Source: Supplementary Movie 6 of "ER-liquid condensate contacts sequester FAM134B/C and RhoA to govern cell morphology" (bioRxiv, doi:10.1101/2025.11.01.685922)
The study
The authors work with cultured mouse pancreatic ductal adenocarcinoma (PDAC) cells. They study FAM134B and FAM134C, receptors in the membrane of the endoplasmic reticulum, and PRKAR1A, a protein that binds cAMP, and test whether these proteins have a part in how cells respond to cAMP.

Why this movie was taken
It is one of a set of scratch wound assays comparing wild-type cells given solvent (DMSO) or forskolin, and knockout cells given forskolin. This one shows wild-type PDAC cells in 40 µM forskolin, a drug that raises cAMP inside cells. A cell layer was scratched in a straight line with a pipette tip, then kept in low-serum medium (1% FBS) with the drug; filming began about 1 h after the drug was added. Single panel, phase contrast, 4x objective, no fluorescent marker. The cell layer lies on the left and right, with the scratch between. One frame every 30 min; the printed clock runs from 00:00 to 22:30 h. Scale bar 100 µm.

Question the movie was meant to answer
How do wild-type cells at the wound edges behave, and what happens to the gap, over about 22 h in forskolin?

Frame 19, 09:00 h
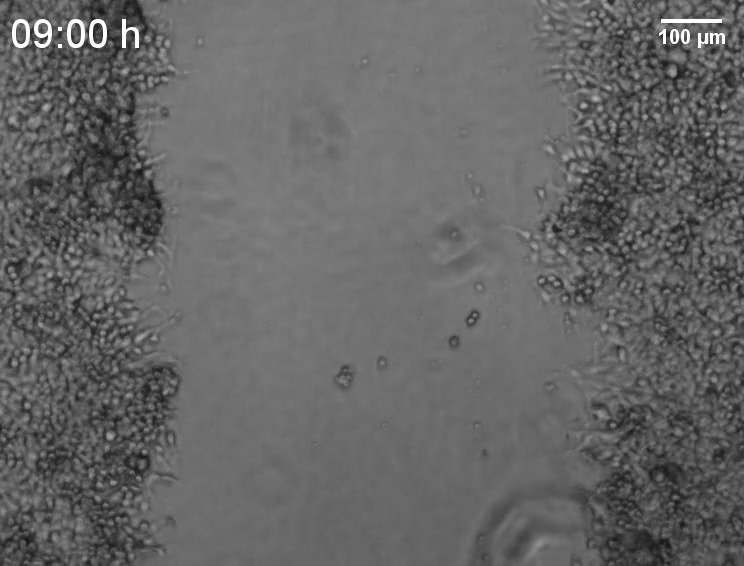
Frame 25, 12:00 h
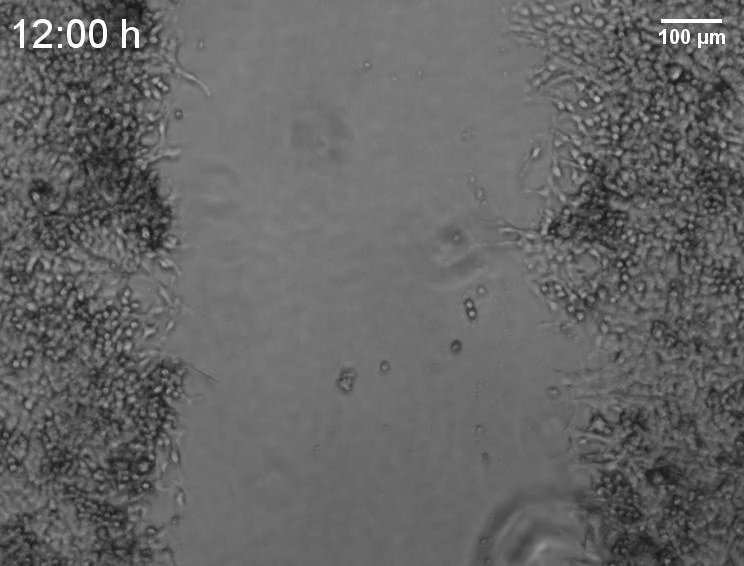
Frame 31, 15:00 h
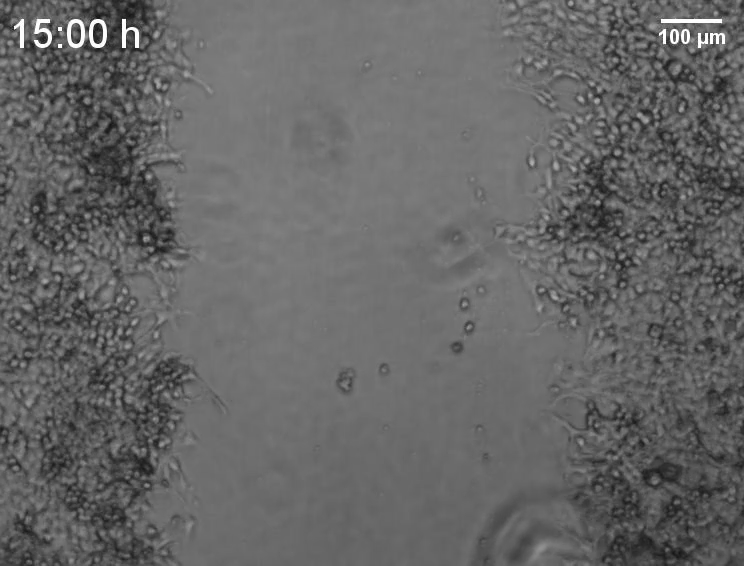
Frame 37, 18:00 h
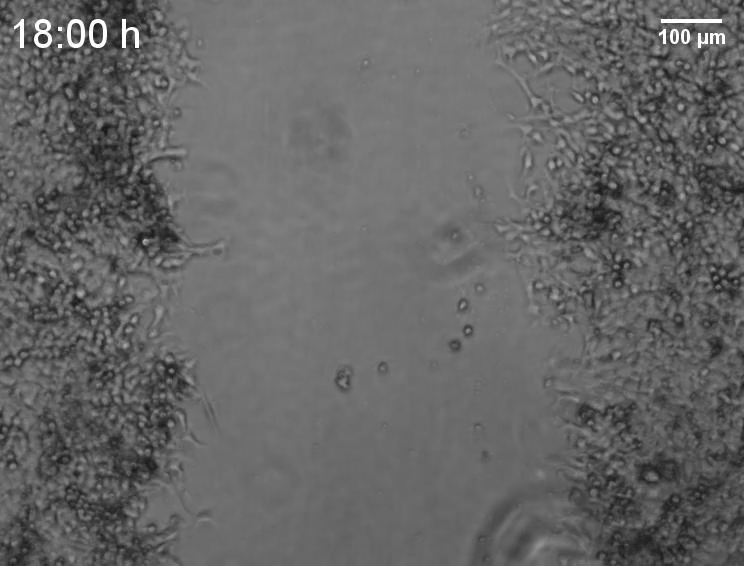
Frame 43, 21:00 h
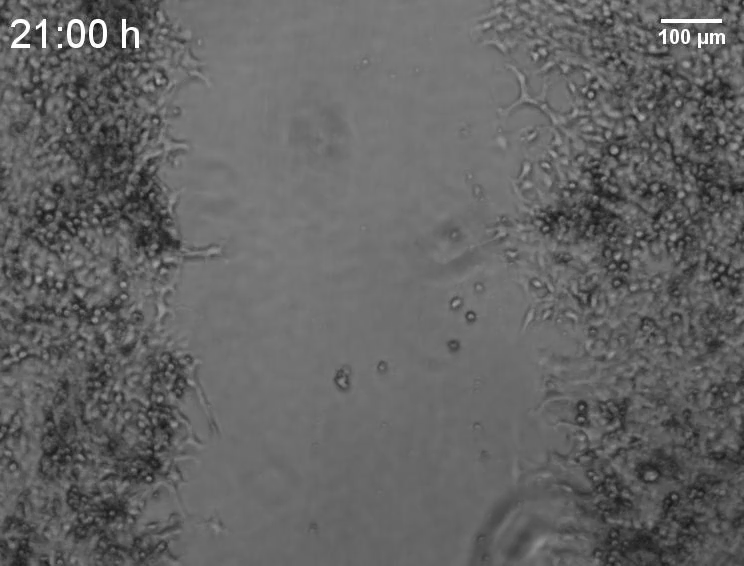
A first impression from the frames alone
Notch cells stop for about 15 h along a straight line close to the original scratch path. Seen: cells fill the notch quickly at first. From about 07:30 their tips stop close to one straight line, near the faces the two clumps had at 00:00. A faint contour runs along this line at about 09:00-11:30. Spindle cells and a thin strand then settle along it, parallel to the margin, and are still there at 22:30. Only a few processes cross it, such as the stalk and the long process lower down. Inference: the notch may be where the sheet peeled back and left its own matrix behind, while the tip scraped matrix away, or scored the plastic, beyond the line. Cells would then refill coated ground fast and stall at a substrate boundary, lying along it by contact guidance. This explains the fast start, the stall and the alignment together, without invoking the drug. Alternatives are a supracellular cable between the clumps, or tips held back by crowded cell bodies. The right front does cross its own clump line, so any barrier would be local or partial.

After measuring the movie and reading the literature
Wound-edge notch fills fast, then nearly stops
In one forskolin-treated wound, cells fill a dent in the left edge quickly and then nearly stop once level with the clumps beside it, a slow pace shared by parts of the same edge that were never dented; why they stop there is untested.

The tests that would settle the cause (matrix or actin staining, an insert-made gap, a second notch) cannot be run from these films. What follows is one notch in one well.

On the left edge of a scratched sheet of wild-type pancreatic cancer cells in forskolin, cells fill a notch between two clumps. The first reader saw them stop for about 15 h on a line near the clump faces, and inferred a boundary left by the scratching tip.

The observation partly holds. All 83 of 83 rows tested reach the line, at a median 11.5 h, and spend a median 8.0 h within 10 µm of it. Speed falls from 7-16 µm/h behind the line to 0.7 µm/h just past it. From 12 to 19.5 h the front is unusually straight. But the slow period lasts about 10-11 h, processes cross earlier and pull back, and the 'contour' is built from processes from both sides that meet near settled debris, with a partly bare pocket behind until about 15 h.

The test the reader asked for, a dwell peak at the line, came out in favour in these rows. I had argued that cells slow before reaching it; finer steps overturned that. Slowing also follows position more than clock time. Still, a boundary is not the better account. All 25 of 25 flank rows pass the line. The notch's late speed, 1.05 µm/h, lies within the 0.63-2.96 µm/h of windows of the same margin that had no notch. Across four movies, 12 of 25 recessed windows dwell longest within 15 µm of their hull line: 5 of 5 here, 7 of 20 in the other three. A slow margin must end near that line, so this is weak evidence either way. No groove is visible, but 4x phase is a weak test.

I favour catch-up followed by the slow pace of this margin (about 60%). Depth predicts early advance here (r = 0.82), and clearly in 5 of 8 margins, but not in this movie's right margin or the DMSO left one. Edge shape is known to set migration mode (PMC10482382), and raised cAMP is known to slow PDAC cells (PMC3898478). A local hold by scored plastic or a cell bridge remains possible; scratches do leave grooves (PMC6718675).

The paper plots closure at 22 h and single cells at 7 h. Its Fig. 7C outlines this notch at 0 h and the straight edge at 22 h without comment; Fig. S7 adds no time course.

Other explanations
1. Substrate boundary left by the tip (about 17%). The tests it needs, matrix staining, plastic imaging and an insert-made gap, cannot be run. For: the dwell peak lies at the line in notch rows and in 12 of 25 recessed windows overall; pipette scratches leave grooves parallel to the scratch (PMC6718675). Against: 25 of 25 flank rows pass it, and lower bands starting 43-59 µm behind end 16-20 µm past it; in the other movies 13 of 20 recessed windows dwell elsewhere, from -90 to +105 µm; early processes cross; the pocket on the near side also fills slowly; no groove in averaged frames 1-14 (weak at 4x beside a halo). Slow margins must end near the hull anyway, so a dwell peak there is weak evidence. Clump faces may be rolled-up sheet and not mark the tip path.
2. Multicellular cable or bridge anchored on the clumps (about 15%). For: straight edge at 12-19.5 h, pocket behind, anchors. Against: loose, crossed by processes, unlike the smooth arcs in the DMSO movie. Needs actin staining.
3. Debris on the line as a focus (about 4%): touched by processes at frames 19-24; cannot explain the whole front.
4. Drift, focus or display artefact (about 2%): corrected; plateau at three thresholds.
5. Crowded cell bodies holding tips back (about 2%): bodies stay behind a partly bare pocket, so not simply crowding at the line; not tested.

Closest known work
Nearest opened: PMC10482382, concave fronts form actin cables and pull forward while convex fronts crawl. Same: edge shape sets behaviour. Differs: MDCK, no scratch, no forskolin. Left as new: only the several-hour dwell of one notch front at the level of its clumps, with cause unknown.
PMC4309897 (opened): keratinocytes close non-adhesive gaps by cables and cites suspended bridges. Differs: engineered gaps, stained cables.
PMC6718675 (opened): AFM, pipette scratches raise plate roughness from 40 to 160 nm, grooves parallel to the scratch; may affect migration. No stall at a border in the passages read.
PMC8064576 (opened): endothelial scratch closes fast for about 5 h, then slowly. Differs: whole front, no notch.
PMC3898478 (opened): raised cAMP inhibits ruffling, adhesion turnover and migration of human PDAC cells. Differs: no wound geometry.
PMC12527913, PMC4510701 (abstracts only): curvature or gap geometry sets closure mode.

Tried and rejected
Withdrawn: my earlier argument that speed falls before the line. It used 3 h forward speeds, which blur position by about 30 µm; with half-hour steps the drop is at the line.
Withdrawn: 'recessed edge faster in 7 of 8 margins' (40-row windows); with row-level data and a circular-shift null it is 5 of 8, main right not among them. Clump-row exclusion lowers r in S6 left 0.82 to 0.76, S8 left 0.61 to 0.45, S5 right 0.65 to 0.54, S7 right 0.50 to 0.23.
Rejected: the notch as uniquely stalled.
First multi-movie mask failed and was redone. Groove search: none. Alignment test: inconclusive. Mask overshoots the visible edge by about 5-15 px, so only relative positions are used.

